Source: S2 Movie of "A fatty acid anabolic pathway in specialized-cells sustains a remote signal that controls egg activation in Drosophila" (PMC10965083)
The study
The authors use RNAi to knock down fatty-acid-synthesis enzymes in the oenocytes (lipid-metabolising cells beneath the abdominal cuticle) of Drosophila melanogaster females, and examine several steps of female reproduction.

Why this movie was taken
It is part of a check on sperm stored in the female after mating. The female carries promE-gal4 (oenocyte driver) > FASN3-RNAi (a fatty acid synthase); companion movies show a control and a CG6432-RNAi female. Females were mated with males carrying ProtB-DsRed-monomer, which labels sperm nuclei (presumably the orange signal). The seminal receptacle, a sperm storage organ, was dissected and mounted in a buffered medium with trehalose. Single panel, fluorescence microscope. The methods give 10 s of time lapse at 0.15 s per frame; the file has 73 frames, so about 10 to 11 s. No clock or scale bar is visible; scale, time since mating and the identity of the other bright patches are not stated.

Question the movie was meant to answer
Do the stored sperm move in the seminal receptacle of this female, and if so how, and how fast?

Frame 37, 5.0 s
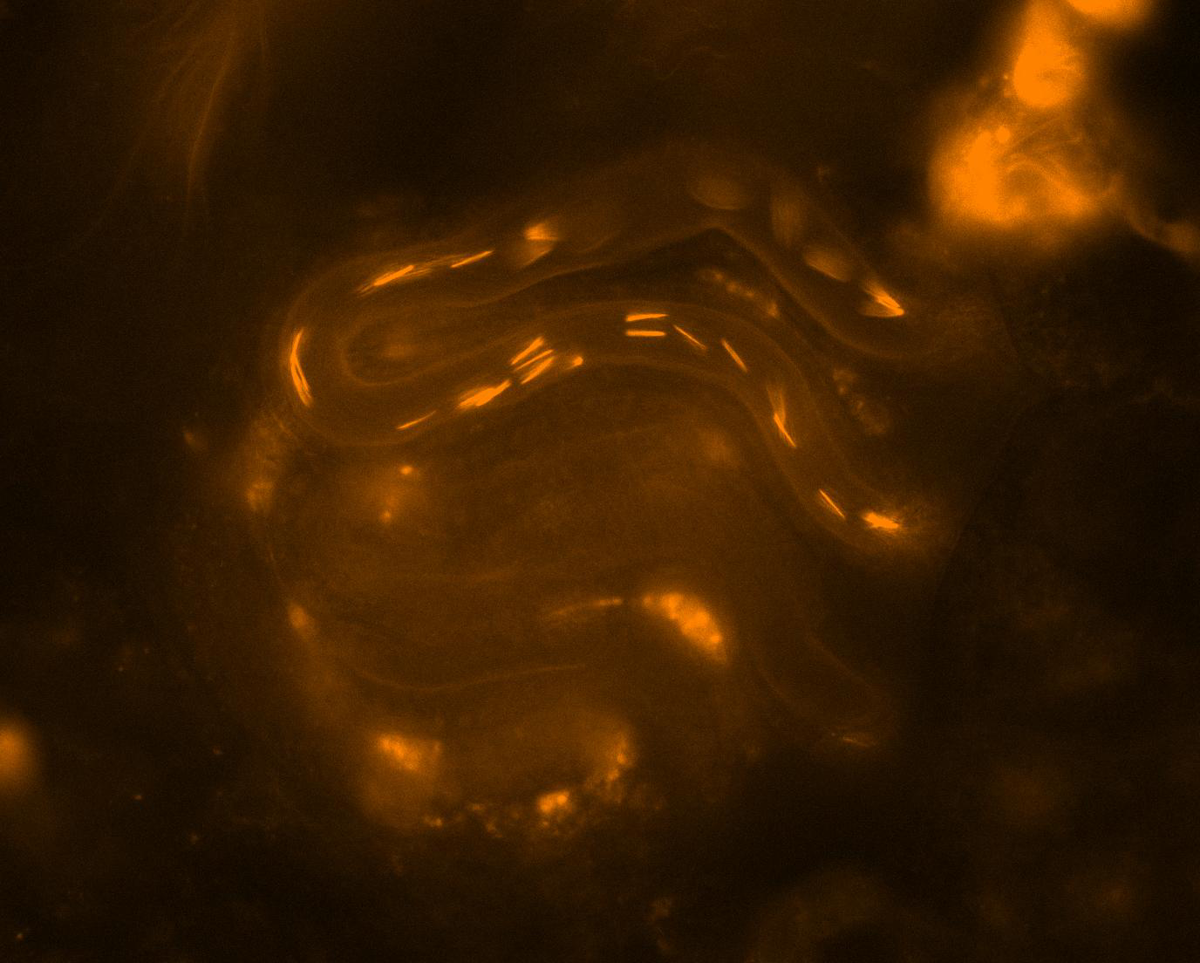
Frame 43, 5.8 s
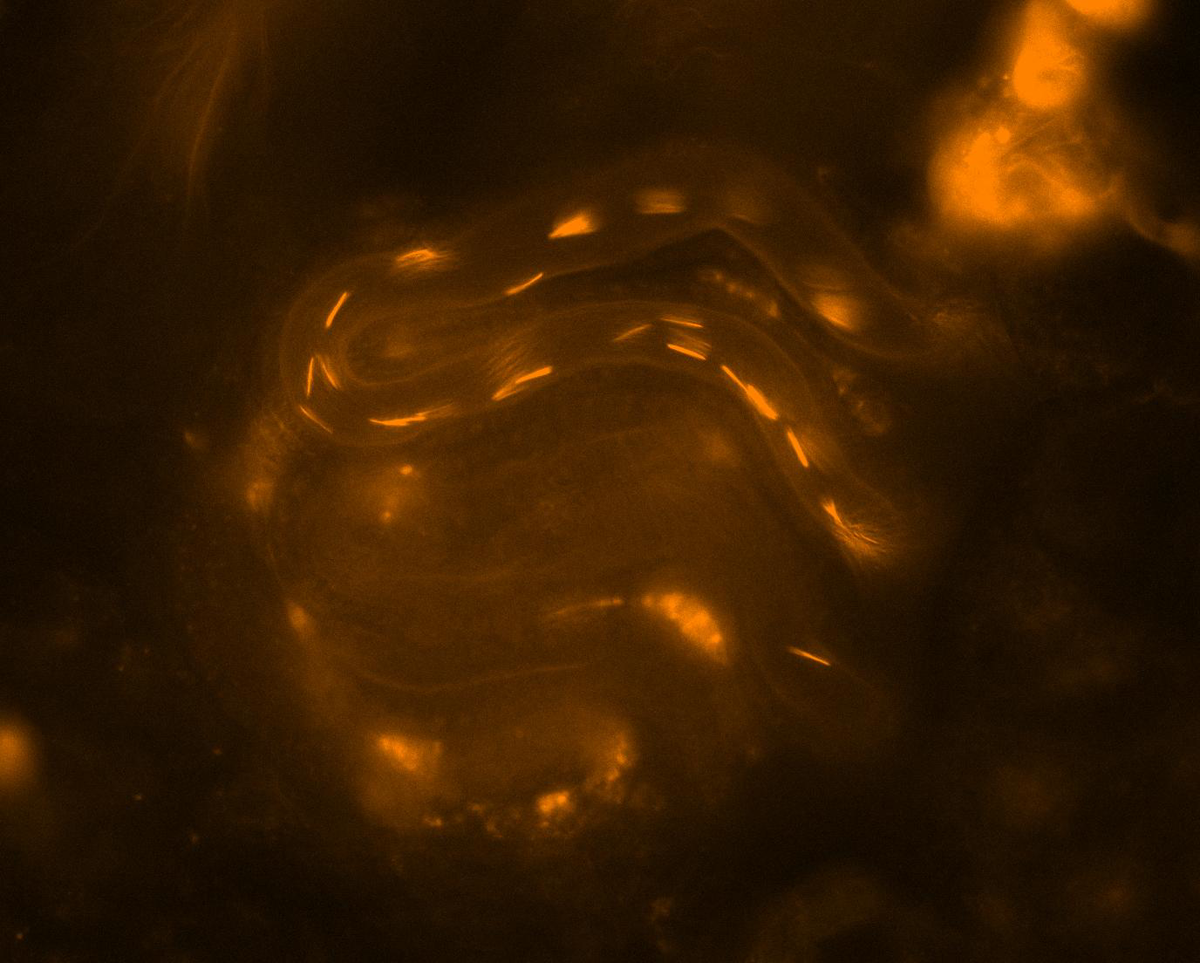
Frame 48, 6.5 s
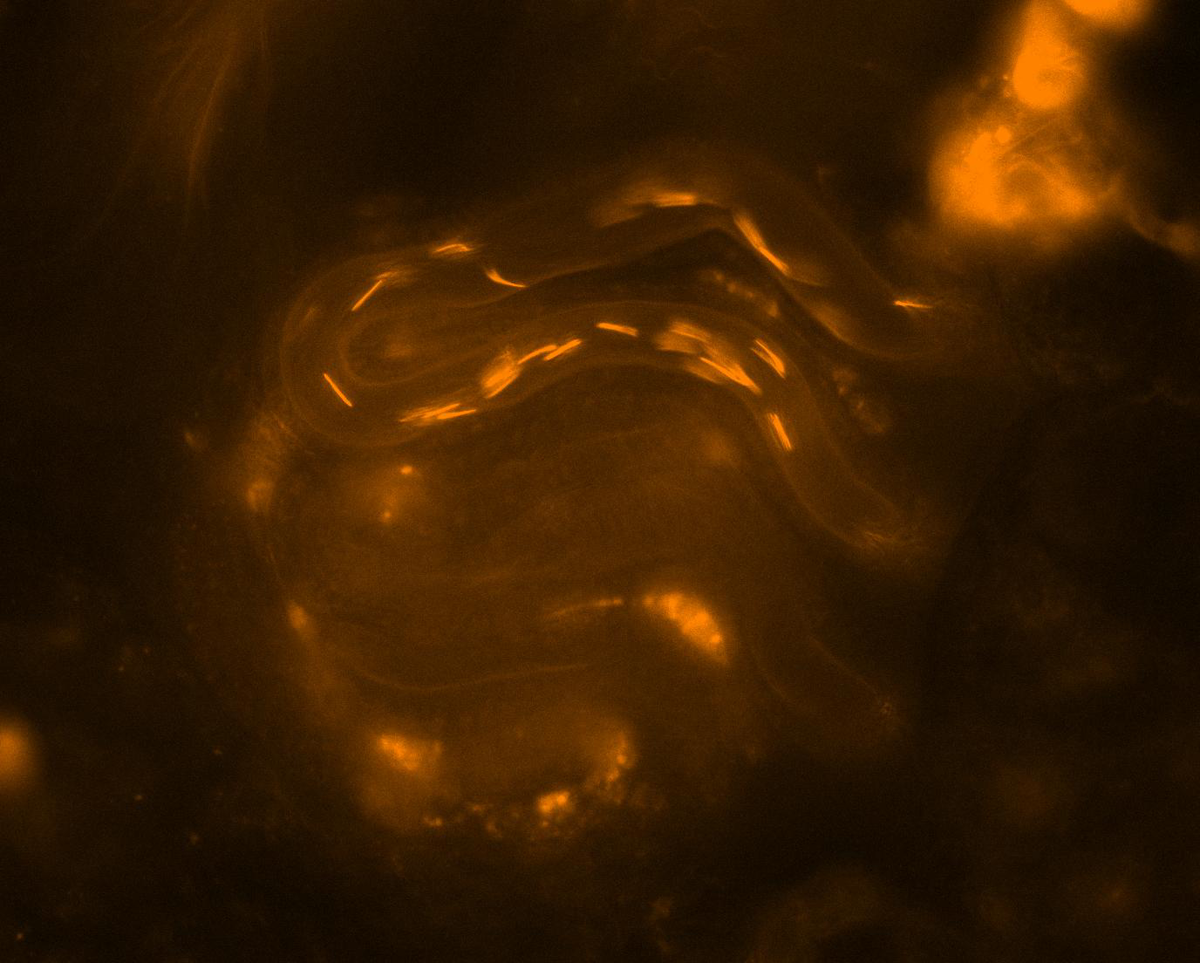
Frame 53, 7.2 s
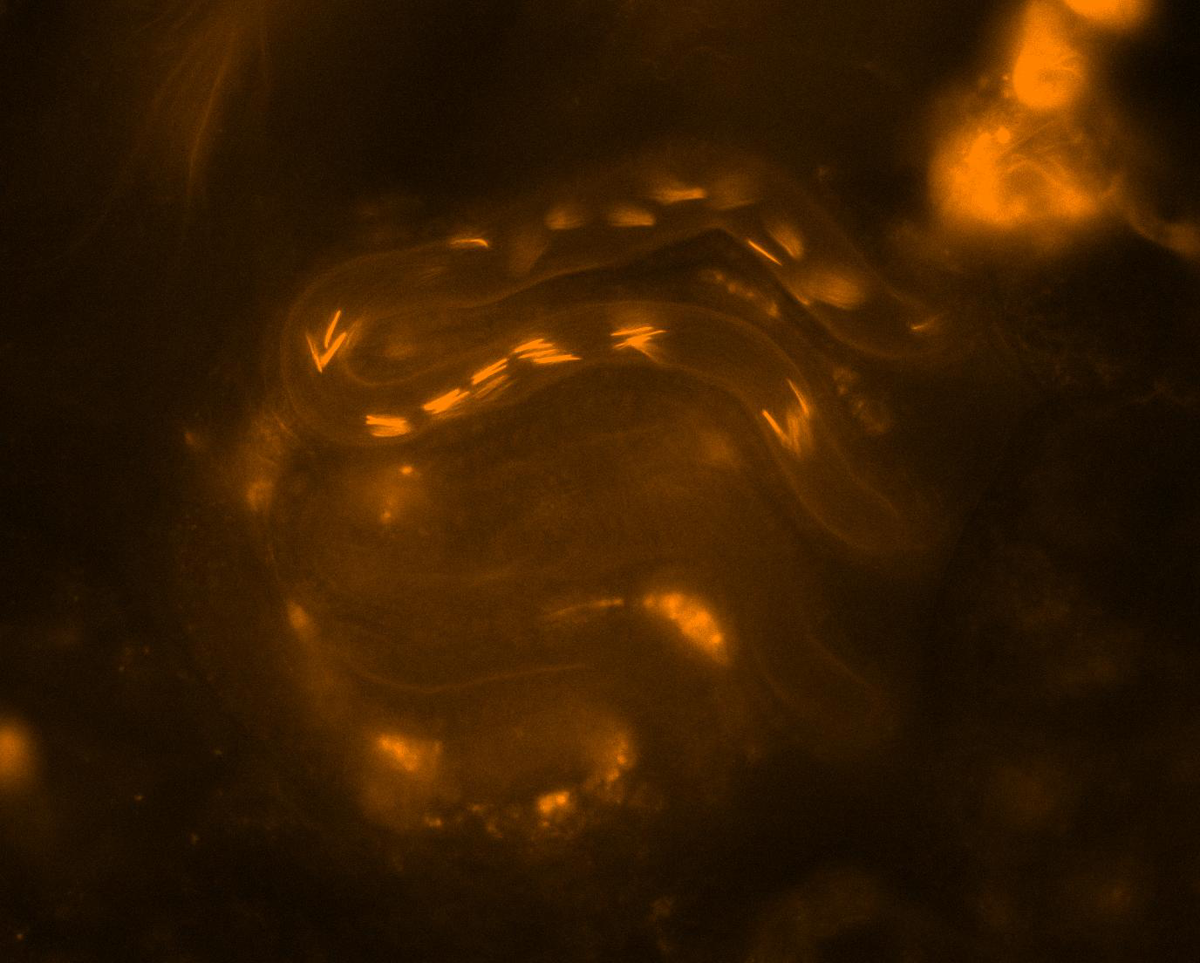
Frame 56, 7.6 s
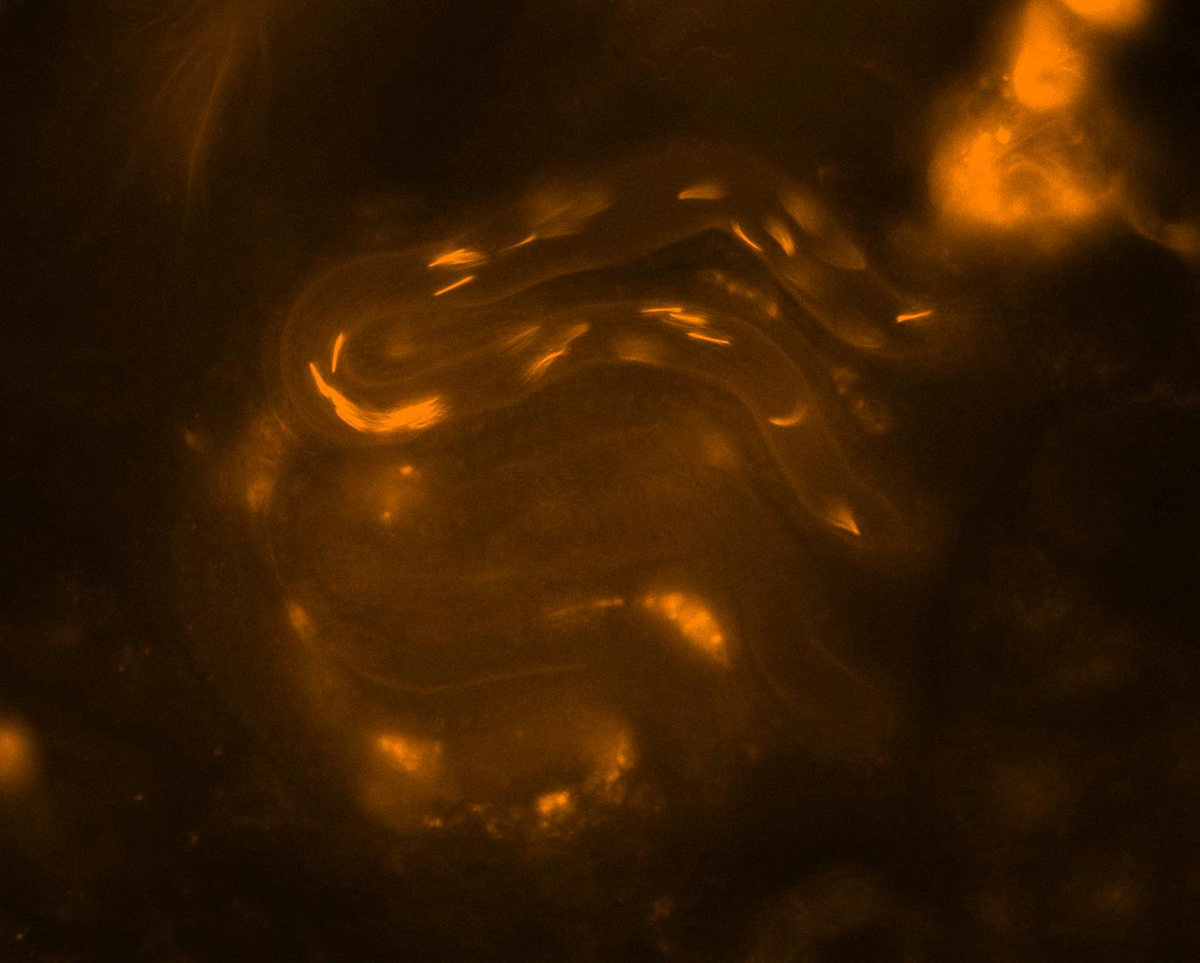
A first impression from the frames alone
An isolated sperm head shuttles out of a turn and back, apparently twice, with no labelled neighbours. Frames: a single head emerges at about 5.1 s, advances, is C-shaped across the lumen at 5.7 s, and returns to the turn by about 6.0-6.2 s. A head comes out again at about 7.9-8.1 s, goes farther by 8.5 s, and returns by 9.0-9.3 s. A head was also near this turn at 0.0 s. Inference: reversal does not need a crowd of neighbouring heads. The repeated out-and-back path could be one sperm switching its wave direction, or a head tethered by a long tail anchored in the crowd elsewhere. That the two excursions are the same cell is unproven.

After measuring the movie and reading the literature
Lone stored sperm heads turn around mid-tube
In a fly's sperm-storage tube, a lone sperm head twice came out of a bend and went back; one of the two returns is plainly a U-turn across the tube rather than a backing-up, the two visits were probably by different sperm, and a similar U-turn is seen in one companion movie.

Two things cannot be settled here: which end of the sperm leads, and what makes it turn. Only nuclei are labelled, so tails, including those of other sperm, are invisible. I also did not count how often turns happen or map flow.

Drosophila females store sperm in a coiled blind tube, the seminal receptacle. Most labelled heads in this movie crowd one hairpin; a second loop is nearly empty. The first reader saw a head leave that loop's bend and return, twice.

Both trips are real, with no drift or exposure jump. In one of the two the turn is resolved. In frames 35-49 a head runs up the left wall, is C-shaped in frame 42, lies across the lumen in frame 43 and goes down the opposite wall, 23-50 px from its outward path. That is a U-turn, not a backing-up. In frames 56-70 a head goes farther and faster and is curved in frame 62, but nearly vanishes in frame 63. Its return is offset 33-36 px at the far end and only 8-19 px lower down, so backing-up remains possible.

The two visitors were probably different sperm. Total light was 38.5-41.6 thousand units in the first trip and 48.6-56.0 thousand in the second, a ratio of 1.34-1.43 at three aperture sizes, and the green channel agrees. Against this, light drops as focus is lost within each trip, the ranges nearly touch at the smallest aperture, and deep heads in a companion movie vary up to 1.9-fold. I put it at 65-70%.

Similar turns occur elsewhere: one clear in the CG6432-RNAi movie, with a dim second head passing beside it, and one probable in the control, among neighbours. So a turn without any labelled neighbour rests on one resolved event. The claim that reversal needs no crowd holds only for labelled heads.

The source paper reports only mean speed, unchanged between genotypes. The nearest paper I opened, Köttgen and colleagues, used the same head label plus a tail label and found 220 of 222 sperm moving tail first; the head here may therefore be trailing round a bend its tail had already made. What is left as new is the resolved U-turn itself, not described in the passages I read. Their videos were not viewable, and a likely relevant 2011 paper was out of reach. I score this as a modest new case of a known kind.

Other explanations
1. Wave reversal with backing-up on the same track: about 10% for trip 1; about 30% for trip 2, where the lower return lies 8-19 px from the outbound path.
2. Head held by a tail anchored elsewhere: simple retraction predicts retracing, not seen in trip 1; a looping head on an anchored tail is not excluded. About 10-15%. No tail label, so untested.
3. Focus sweep faking a return: rejected for both; the head is sharp and displaced going and coming, static walls unchanged.
4. Different sperm on the two legs: rejected in trip 1 (continuous path, 38.5-41.6k in f38-43). In trip 2 about 10%: f63 is nearly blank, but light matches before and after (51.8-53.5k; 48.6-56.0k at 40 px).
5. Same sperm on both trips: 30-35%.
6. Passive flow: thought unlikely because heads elsewhere move in both directions at once (by eye), but not measured.

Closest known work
Nearest opened: PMC3098850 (Köttgen 2011). Same: ProtB-DsRed heads in the seminal receptacle, single sperm tracked, with tails also labelled; 220 of 222 moved tail first. Left as new: a resolved U-turn of a head across the lumen, not described in the passages I read; its videos could not be viewed and may show one.
PMC3210755 (opened): movie of motile sperm heads in a control receptacle; passages read do not describe individual turning.
PMC10786823 (opened): heads tracked by region of the tract; passages read give no receptacle turns.
PMC10847118 (opened): structure of the 2 mm blind tube and its wide distal lumen; no motility.
PMC5636881 (squid flagellar turn; abstract opening only).
Lead not tested: Yang and Lu 2011 (Biol Reprod), recalled as reporting bidirectional movement and both wave directions; not found by search.

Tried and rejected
Drift, exposure change and focus sweep. Same sperm on both trips: disfavoured, not excluded. Strict periodicity: only two entries seen, with gaps of about 31 and 7 frames after the preceding exits. Knockdown-specific effect: a similar turn in S3, another knockdown, does not test this; the control case is only probable. My first statement that the S3 turn was isolated was wrong: a dim head passes beside it. Not done: automated tracking of the crowd, turn frequency, flow mapping. Tail and wave direction are not measurable here; scale is inferred from head length.

